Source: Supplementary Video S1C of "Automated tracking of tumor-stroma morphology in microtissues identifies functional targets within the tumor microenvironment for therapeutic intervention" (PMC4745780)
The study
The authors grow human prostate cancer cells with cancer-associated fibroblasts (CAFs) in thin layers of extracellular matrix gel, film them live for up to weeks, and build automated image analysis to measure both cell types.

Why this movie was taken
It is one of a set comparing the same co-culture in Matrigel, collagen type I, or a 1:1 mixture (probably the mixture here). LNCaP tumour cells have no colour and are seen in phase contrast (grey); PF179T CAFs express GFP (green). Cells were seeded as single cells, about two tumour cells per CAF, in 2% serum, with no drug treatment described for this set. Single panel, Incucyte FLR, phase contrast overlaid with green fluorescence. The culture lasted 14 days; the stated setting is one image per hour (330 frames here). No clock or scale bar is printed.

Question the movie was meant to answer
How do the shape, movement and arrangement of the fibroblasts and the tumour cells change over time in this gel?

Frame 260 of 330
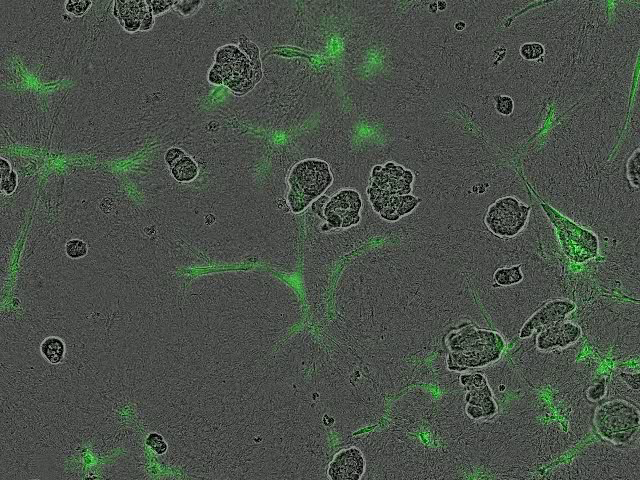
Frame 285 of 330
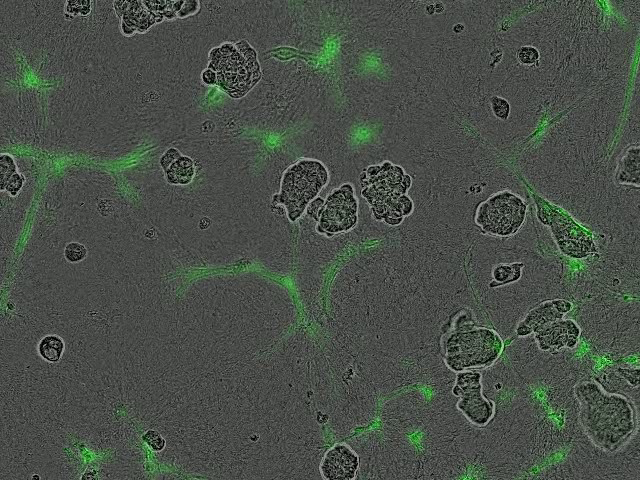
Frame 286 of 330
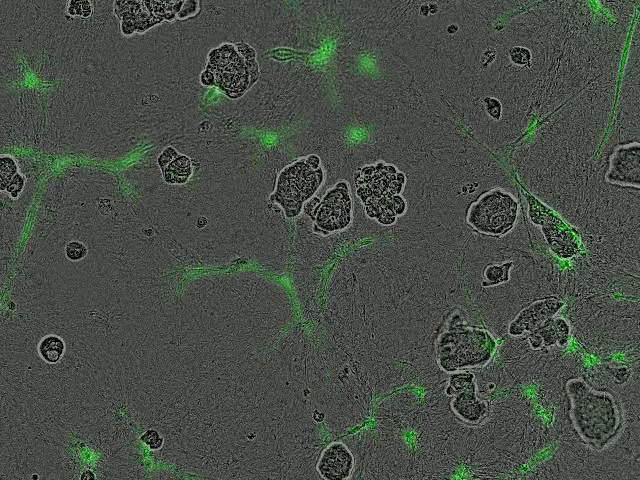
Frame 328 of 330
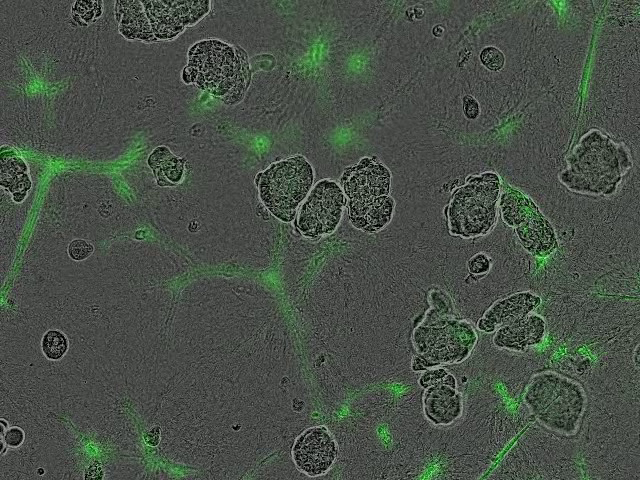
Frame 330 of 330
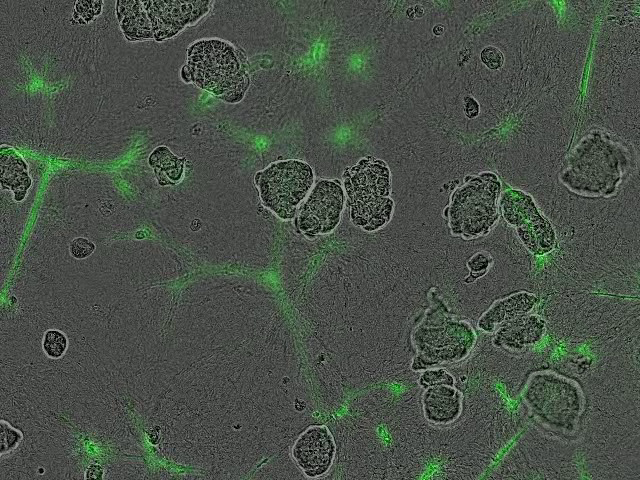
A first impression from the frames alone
Abrupt graded gel shortening followed by slow relaxation. Seen, from the contact sheets and the measurements in the notes: clusters, debris and fibroblasts on the far side shift inward together between 285 and 286, with displacement falling off across the field, then continue more slowly. Clusters that had been apart later abut. Inference: a distant attachment failed and stored tension was released. This turns the culture into an accidental stress-release test and drives tumour-tumour contact without cell migration. A handling disturbance or stage event cannot explain a strain gradient by stage shift alone, but could have triggered detachment.

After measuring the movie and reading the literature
Gel shrinks abruptly after the plate is handled
Late in one two-week culture, the gel holding the tumour cells and fibroblasts suddenly shortened by a few percent and carried its cells along, in the same frame as signs that the plate had just been moved or its medium changed.

What cannot be shown comes first: no gel edge is visible in any file opened, so detachment is inferred, and the case is one event in one well (1 of 3 wells measured).

The jump itself is real gel strain. Matching image blocks between frames shows that between 285 and 286 cells, debris and matrix texture move left together, by almost nothing near the left of the view and by more than 9 pixels near the right. The shortening is about 1.9%, then 1.1% and 0.6%, mostly along one axis. No other reliably matched pair comes close, though 67 of 329 pairs could not be matched well. The fast part has a time constant of about 1.5 frames; slow contraction then runs to the end at about three times the rate of the preceding 45 frames. It does not measurably decay, and similar rates occur earlier in the film, so 'relaxation' is not supported.

The first reader inferred failure of a distant attachment. The still left side is not a demonstrated anchor: Video S2 shows the same well in a wider view, where the whole field also jumps by about 18 pixels at 286, and this movie appears to be a shift-corrected crop. The graded strain survives removal of that shift. There is also a visible trigger. Exactly at 286 a green haze appears at the left edge of the wide view and fades over about ten frames. The methods state medium changes every three to four days. The Matrigel and collagen films show late haze steps at 282 and 278, plausibly the same plate event, but the clocks could not be aligned. Neither gel shows a directional strain jump.

Handling is the likely trigger, but not a sufficient one: large strain accompanies 1 of 6 haze steps in this well, three others gave little, and two could not be measured. Partial release of a tensed gel is the leading response at about 0.55. Contraction on fresh serum and swelling changes remain possible; a smaller decaying contraction just after loading, frames 2-4, keeps the latter alive.

The claim that the event drives tumour-tumour contact is only partly supported: 2 of 4 neighbouring pairs closed measurably during the jump. In 3 of 4, centres later widened slightly as organoids enlarged, so growth probably finished the contact.

The passages and figures read do not report the event; Fig S2 was not opened. Fast-then-slow shortening after release of an anchored fibroblast gel is described in PMC6650198. The practical lesson is that translation-only stabilisation leaves such strain in place. Low interest as biology.

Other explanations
(1) Active CAF contraction stimulated by fresh serum, about 0.15. For: coincides with a probable medium change. Against: little strain at 3 of 3 other measurable haze steps here, and none in collagen at 278 (du/dx -0.10).
(2) Thermal, osmotic or swelling change of the gel, about 0.10. For: frames 2-4 contract and decay similarly, and that episode is also somewhat stronger in x (-0.9% vs -0.5%). Against: 286 is about 5:1 in x over y; it does not recur at 3 of 3 other measurable steps or in 2 of 2 other gels.
(3) Displacement or bending of the gel by pipetting or plate movement, no loss of attachment, about 0.08. For: timing. Against: motion continues in the same direction for 3 frames and does not recover by 330.
(4) Pure stage shift, focus or magnification, under 0.02. A rigid shift is present but cannot make the gradient; x and y scale differently. Matrigel at 282 changes by +1.18/+1.02, isotropic and opposite in sign, as focus or magnification would.
(5) Missing time, under 0.02: about 65 missing frames would be needed at the pre-event rate, and the decay over 287-288 would not follow.
(6) A CAF cable snapping inside the field, about 0.02: CAFs in the one right-hand region inspected move with the gel without visible retraction; the rest of the field was not checked for this.
Unassigned: about 0.06.

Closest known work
Nearest, opened: PMC6650198. Anchored fibroblast-populated collagen matrices were deliberately released by flushing medium under a lifted edge; fast contraction in the first 2-10 min, slower afterwards, called characteristically biphasic. Same: fast then slow shortening of a fibroblast gel. Different: deliberate, whole gel, measured at the edge over 60 min, no tumour cells. Left as new: only an internal strain map of one accidental event in a CAF/tumour mixture gel.
PMC6702460 (opened): microscale gel-contraction platform; only one background passage, on detaching gels by pipetting force, was returned.
PMC7537788 (not opened, abstract): live imaging of microscale gel contraction.
PMC2764386 (not opened, abstract): simultaneous imaging and force measurement of early fibroblast contraction.
PMC9936192 (not opened, abstract): CAF remodelling of collagen fibres.

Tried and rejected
Uniform drift: rejected by the gradient. Magnification or focus: rejected by x/y anisotropy. Larger fitted gradients at 135, 174 and others: rejected as failed matches in blurred frames (low inlier counts). Aligning movie clocks by stage jitter: no consistent lag, not used. First S2 analysis returned no output and was rerun. Strain front spreading left after 290: confounded by registration.
Contact claim, 285 -> 288 -> 330: trio A-C 83.2 -> 79.3 -> 80.3; right pair 66.4 -> 60.7 -> 63.0; trio A-B 41.3 -> 40.5 -> 42.7; lower pair 78.3 -> 76.7 -> 73.2; trio C-right 118.9 -> 114.9 -> 106.7. Of four neighbour pairs, 2 of 4 closed beyond about 2 px of tracking error during the jump. By 330, 3 of 4 had widened slightly again while organoids enlarged (by eye), and the lower pair kept closing. Organoid outlines were not measured reliably (segmentation in a check fragmented), so the share due to growth is inferred.

